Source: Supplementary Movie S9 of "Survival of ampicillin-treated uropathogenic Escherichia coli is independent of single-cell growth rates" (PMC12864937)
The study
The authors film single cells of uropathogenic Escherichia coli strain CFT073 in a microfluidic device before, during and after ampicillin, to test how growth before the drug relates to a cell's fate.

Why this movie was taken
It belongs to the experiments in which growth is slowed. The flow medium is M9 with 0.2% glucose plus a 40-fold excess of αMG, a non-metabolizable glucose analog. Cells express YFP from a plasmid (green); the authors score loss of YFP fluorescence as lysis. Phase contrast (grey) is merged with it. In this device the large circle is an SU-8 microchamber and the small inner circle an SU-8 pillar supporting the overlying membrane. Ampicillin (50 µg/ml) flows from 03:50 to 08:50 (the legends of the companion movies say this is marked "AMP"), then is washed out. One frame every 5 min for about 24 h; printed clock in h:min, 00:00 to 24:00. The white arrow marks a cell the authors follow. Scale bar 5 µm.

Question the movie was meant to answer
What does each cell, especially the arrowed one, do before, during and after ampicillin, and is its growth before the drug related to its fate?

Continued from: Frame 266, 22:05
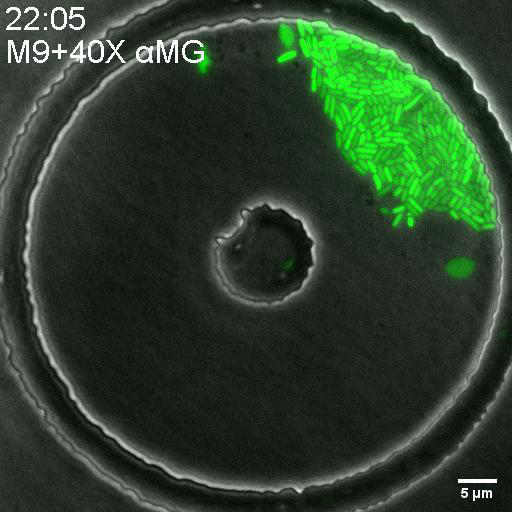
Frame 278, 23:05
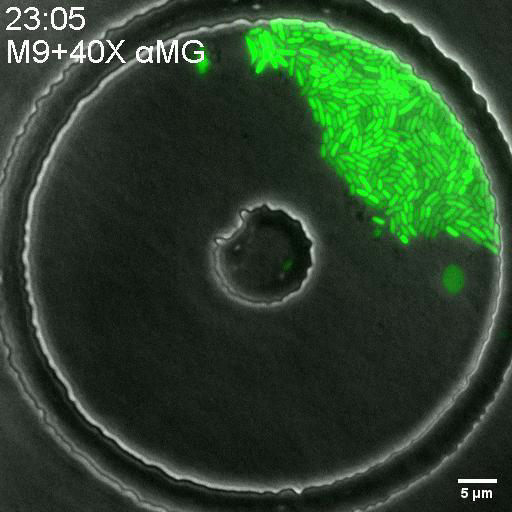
The recovered lineage keeps multiplying under αMG, but its spread is slower: the rod colony's area grows about 1.3-fold in an hour, a doubling time of nearly three hours. Rods advance about 3–4 µm along the wall at both ends and fill the notch where the faint disc had been, supporting the idea that the disc was a physical obstacle. A persistent brighter patch near the wall intensifies; growth pressure has probably tilted or stacked cells there, although higher YFP content is possible. Such stacking means that area now underestimates growth, so true slowing by crowding is possible but not proven.

The isolated oval body beyond the lower edge turns through nearly a right angle with little change in size, drifting only about 1.5 µm. Passive rotation of a non-growing cell fits best and agrees with the earlier rolling interpretation; retained YFP still shows containment, not recovery.

The large oval at the other end becomes indistinguishable among fanned, overlapping rods from about 22:35. It may have lysed or simply been covered. The pillar cell remains dim and non-growing.

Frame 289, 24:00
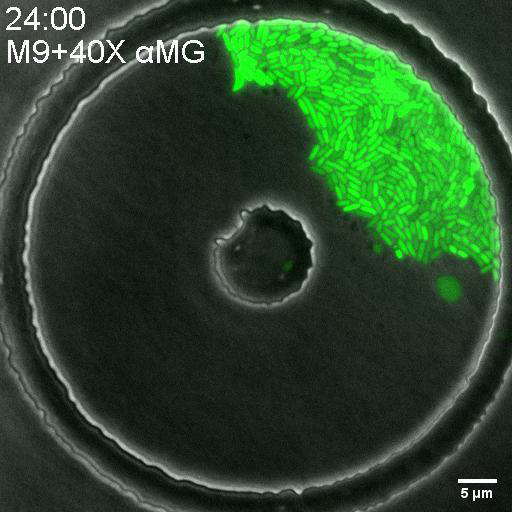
The arrowed cell's lineage still multiplies 15 hours after washout: colony area grows a little over 1.2-fold in 55 minutes, close to the previous hour's pace, and rods advance about 3 µm along the wall at both ends. At the leading end, fanned rods become a brighter, poorly resolved mass, probably tilting or stacking.

Beyond that end, the compact remnant of a damaged cell loses YFP in place. It is bright until 23:30, drops to about half by 23:35, dims slowly until 23:50 and is gone by 24:00. This graded loss fits envelope failure and leakage better than flow removal, making it a clear case of very late lysis.

The isolated oval shifts about 1 µm and tilts without growing, as the small dim fragment is pushed ahead of the colony. The pillar cell never grows or divides, and its YFP has faded to about half of its starting level, by bleaching, slow loss or focus, so its viability remains unknown.

In this chamber the one lineage that regrew came from a cell that was not growing before ampicillin, while no pre-drug grower re-established rod growth. One cell cannot give a rate, but its fate fits protection by low wall synthesis when the drug arrived.

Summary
ΑMG competes with glucose for uptake, so *E. coli* slows its growth and wall turnover, and ampicillin's damage builds slowly. Before the drug (00:00–03:45) most cells grow, doubling in about 2.5 h, and the wall cluster goes from four cells to about ten or eleven. The arrowed cell does not: it stays a single rod of about 2 µm. During ampicillin (03:50–08:50) the growers keep expanding at nearly their old pace until about 05:25, then bulge, often near midcell, and become triangular, branched or tailed; about two probably lyse by 06:30. Blocked wall synthesis with continuing wall cutting fits this. The arrowed cell stays a smooth rod and starts to lengthen slowly from about 07:00.

After washout the arrowed cell elongates faster, reaches about 5 µm and divides into two at about 10:00–10:20, four by 11:00 and about eight by 12:20. Its lineage makes the whole colony: over thirty rods by 15:30 and hundreds by 24:00. The misshapen growers swell, round up, lose YFP or disappear between 10:20 and 24:00; one oval body remains without growing. The pillar cell never grows, and its YFP slowly fades to about half.

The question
The movie answers this for the arrowed cell. It shows no growth while its neighbours divide (00:00–03:45), keeps rod shape while they deform (05:15–07:30), and founds the only regrowing colony (10:00–24:00). It can be followed continuously because it stays at the end of the cluster, against the wall. Here, then, not growing before the drug goes with survival, and every grower whose fate is visible fails to re-establish rod growth. Low wall synthesis when ampicillin arrived is the likely protection, but this movie does not measure it.

This is one cell, and it is not a rule. The pillar cell is a second non-grower that neither lyses nor recovers. The authors' companion movies include growing cells that survive in αMG and a non-growing cell that lyses, and in other work most ampicillin persisters from exponential cultures had been growing before the drug [PMC12074638]. Growth state may shift the odds without fixing the fate; counts over many chambers are needed.

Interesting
1. The survivor begins to lengthen while ampicillin is still flowing, from about 2.0 µm at 06:45 to 3.0 µm at 08:50, without bulging. I am fairly sure of the lengthening, though tilt could add a little early on. It could be waking with few damaged sites or be growing where the drug is less effective. Fluorescent D-amino acids during treatment would show whether it inserts wall.

2. Elongation returns before division: the rod grows to about 5 µm, then divides about three times while its area rises only about 2.4-fold (10:10–12:30). I am confident of this order. Slow replacement of blocked PBP3 could delay septation. Labelled FtsZ and PBP3 would test it.

3. Lysis can come very late. A compact remnant fades in place from 23:35, over 14 h after washout. I am fairly sure of this loss; earlier abrupt losses could be flow. Early YFP scoring could therefore overcount survivors. A membrane-permeability dye with finer time steps would test this.

